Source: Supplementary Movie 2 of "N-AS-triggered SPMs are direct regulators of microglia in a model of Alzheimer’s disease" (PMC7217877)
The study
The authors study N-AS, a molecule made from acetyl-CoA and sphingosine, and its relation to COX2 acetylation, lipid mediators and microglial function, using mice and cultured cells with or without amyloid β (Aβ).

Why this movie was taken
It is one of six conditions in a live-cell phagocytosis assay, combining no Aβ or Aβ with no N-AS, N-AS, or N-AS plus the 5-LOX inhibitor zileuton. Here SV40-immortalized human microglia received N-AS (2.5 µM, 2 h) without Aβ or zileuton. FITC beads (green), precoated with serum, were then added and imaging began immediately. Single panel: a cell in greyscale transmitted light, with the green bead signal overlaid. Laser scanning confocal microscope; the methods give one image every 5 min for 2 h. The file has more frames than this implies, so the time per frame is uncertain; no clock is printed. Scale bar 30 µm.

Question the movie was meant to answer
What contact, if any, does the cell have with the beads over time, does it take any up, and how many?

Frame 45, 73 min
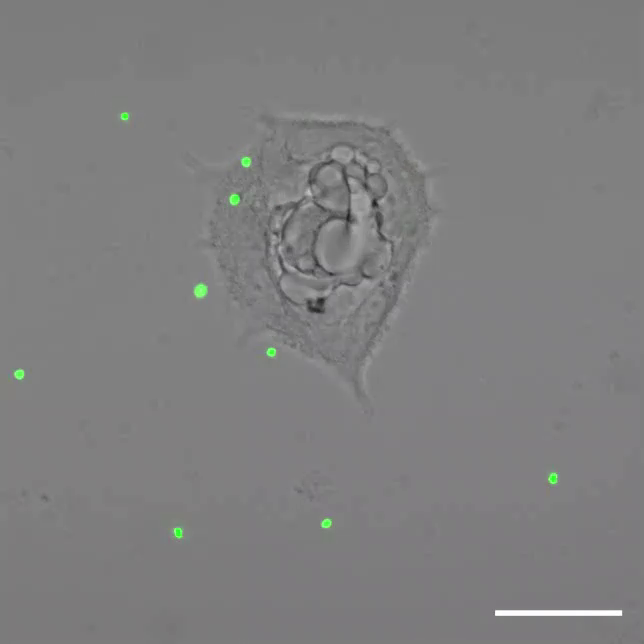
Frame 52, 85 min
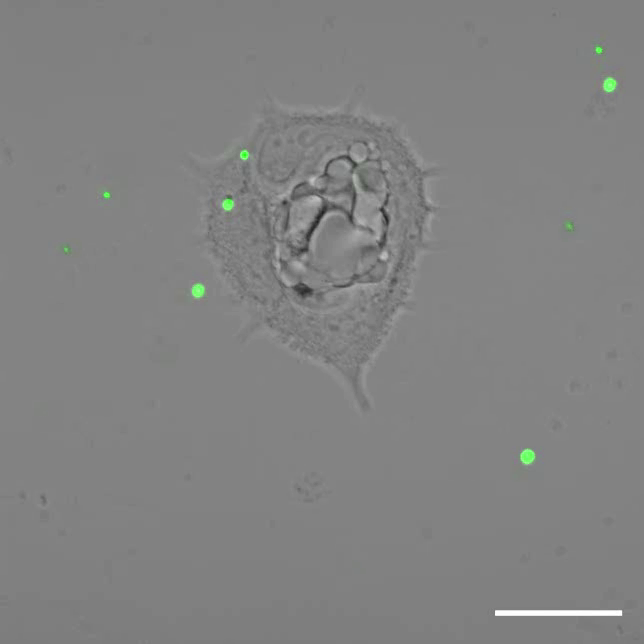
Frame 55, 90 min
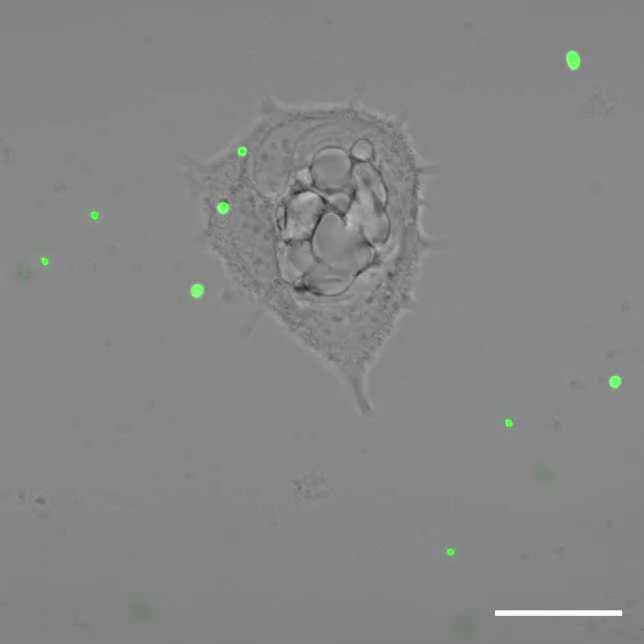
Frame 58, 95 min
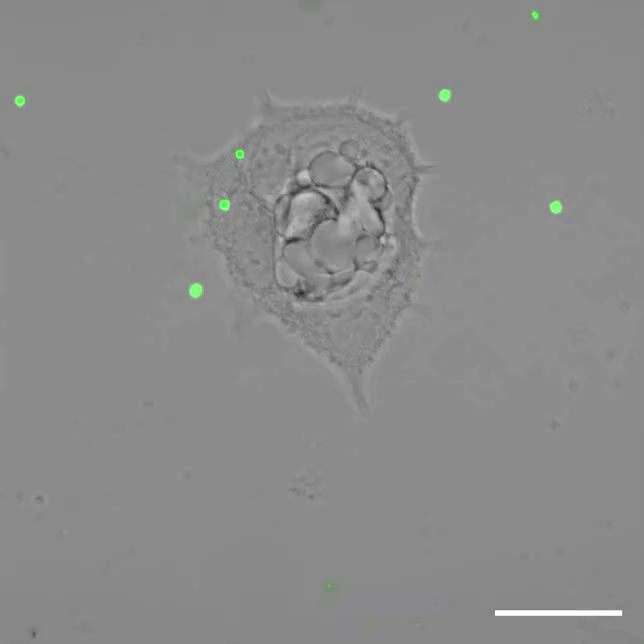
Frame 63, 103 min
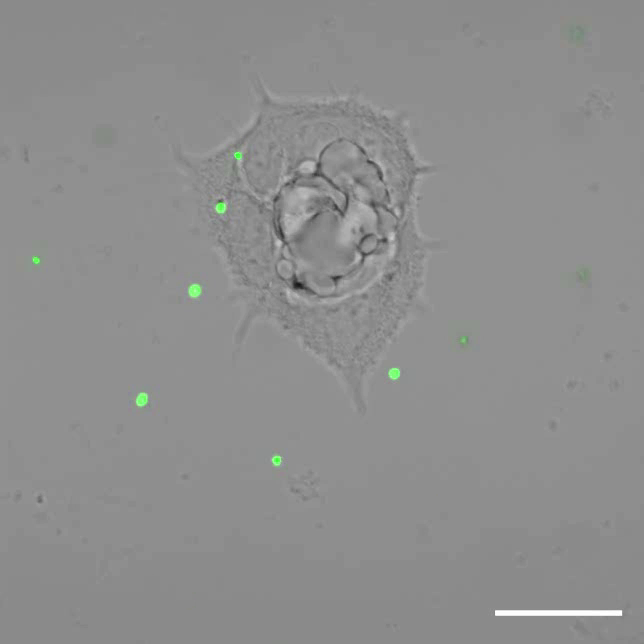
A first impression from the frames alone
Late in the movie the cluster looks nested: a smooth body inside a pale surround, with the host's spotted ovals bent around it, as if a whole engulfed cell were inside. Seen: from about 73 min a smooth-edged body becomes clear in the cluster. By 112-120 min it is a sharply bounded oval set within a paler, partly granular crescent, with small round lobes outside it and a second bright curved boundary on the tail side from about 95 min. Spotted ovals lie on the bead side and above. Known: cell-in-cell structures can show an inner body in a vacuole with a displaced, crescent-shaped host nucleus. Inference: vacuoles pressed side by side predict shared walls, whereas a nested body with its own surround fits an engulfed or invading cell at least as well. If so, the cell was already occupied by a large meal before beads arrived, which could by itself explain poor bead transport. Giant swollen endolysosomes with overlapping outlines remain a strong alternative.

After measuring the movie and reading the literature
Crowded, shape-changing lobes inside one microglial cell
In one cell of the six movies, a cluster of shape-changing lobes comes to look like a body within a body, but the nested look builds up from lobes lying side by side, and without labels the film cannot tell swollen vacuoles from a swallowed cell.

The tests that would settle this, DNA, membrane and fluid-phase labels in z-stacks, cannot be run on this film. What follows concerns one cell, in 1 of 6 movies.

Late in the film a large smooth body does look set inside a paler, partly granular surround, as the first reader saw. Following the cluster image by image weakens the inference of a cell within a cell. The cluster is there at frame 1 as two big bodies with granular material between them, and breaks into many lobes by frames 20-30. At frames 43-56 the smooth body and the granular compartment lie side by side with a straight shared wall, the arrangement the reader expected of vacuoles. The smooth body then enlarges, unevenly, from roughly 87 to 235 µm² between pale compartments, until they look like one crescent. By a rough count the surround is clearly bright in 4 of 12 sectors at the end, no more than at frame 45. The 'bent' ovals reduce to one convincing round, nucleus-like oval and one doubtful one.

Other features keep an engulfed cell in play. The lobes form one compact mass with a common edge, large enough to be a cell (about 500 to 870 µm²), though the host spreads too. The top lobes change between images more than the core (median match 0.31 against 0.65), but the whole cluster (0.53) changes no more than the neighbouring oval (0.54). Two bodies becoming many also goes against simple vacuole merging. I favour vacuoles at about 48%, an engulfed cell or corpse at about 38%, and an overlying cell at about 8%. Overlap can occur: in movie 3 a cell rounds and divides on or against another, but with a halo.

None of the five other movies has such a cluster (sampled frames). With about one main cell per film this neither supports nor excludes an effect of N-AS, and it counts somewhat against either being common in this line.

Supplementary Fig. 6e pictures what looks like the same cell and does not remark on it; Fig. 6f plots only beads. The searched text, Methods, supplement and reviewer file returned nothing on it. The nearest paper opened describes entosis in adherent tumour cells, with a compact round inner cell and a crescent host nucleus that are not seen here. Microglial cannibalism and vacuolation after a sphingolipid derivative are also published, so the likely answers are of known kinds. Cause, mechanism and any effect on bead handling are untested.

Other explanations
1. A whole engulfed, blebbing or degrading cell, about 38%.
FOR: one common outline; lobes bulging outward and changing between images; granular material beside smooth areas; a bright curved tail-side boundary; equivalent diameter about 25-33 µm, large enough for a cell.
AGAINST: no inner nucleus seen; no continuous clear space around the mass; the one convincing oval is not a crescent; entry not filmed; the nested look forms late from neighbouring lobes; 0 of 5 other movies show it. The images are too far apart to measure bleb lifetimes.

2. A second cell lying on or under the first, about 8%.
FOR: in movie 3 (1 of 6 movies) a cell rounds and divides on or against another, so overlap can happen.
AGAINST: that cell is out of focus with a halo, whereas these lobes are sharp and stay within the host outline.

3. Other, about 6%: refractile inclusions, large surface invaginations, vacuolation of a dying cell. An imaging or codec artefact is unlikely, because the walls persist and move across distinct images.

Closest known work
Nearest opened: PMC5624876 (entosis stages in A431 and MCF7). Same - a cell in a large vacuole of an adherent host, some hosts with two nuclei. Differs - round compact inner cell in a clear vacuole, crescent host nucleus, epithelial tumour cells, hourly images over 80 h. Left as new: at most, one unlabelled example of an unidentified cluster in a human microglia line.

Also opened, passages only:
- PMC11524473 (zebrafish microglia cannibalism): microglia take up other microglia's material; differs - in vivo, mainly debris of dead cells, fluorescently traced.
- PMC6695441 (uptake of necrotic cells across 21 normal cell lines): same-line uptake; differs - heat-killed prey, two dyes; the cell types listed do not include microglia.
- PMC9267113 (Jaspine B, a sphingolipid derivative, vacuolates A549 cells): large vacuoles; differs - other compound and cell, toxic. A lead only for N-AS.
- PMC6562668 (SV40 human microglia line) and PMC12931265 (human microglia line with Cryptococcus): no comparable structure in the passages returned.

Abstract only: PMC9944300 (giant vacuoles modelled as inverse blebs), PMC10803372 (rapid, reversible vacuolation), PMC5505699 (mitosis-driven entosis).

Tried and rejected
- Automatic segmentation of the cluster: enclosed the whole cell; replaced by hand outlines.
- Tracking the dark granule by darkest point: jumps to other dark walls at several frames, e.g. 13-18 and 36; no rotation claimed.
- Brightness as a test of fluid versus cytoplasm: body matches both; uninformative.
- Bright-sector count as a test of progressive nesting: 4 at frame 45 and 4 at frame 73, so it does not show the surround increasing.
- Correlation turnover as a test of blebs versus vacuoles: shows the top lobes change, not what they are; whole cluster (0.53) is no more changeable than the nuclear oval (0.54).
- Drift check on fixed debris: weak matches, not used.
- 'An engulfed meal explains poor bead transport': one cell, no comparison; unsupported.

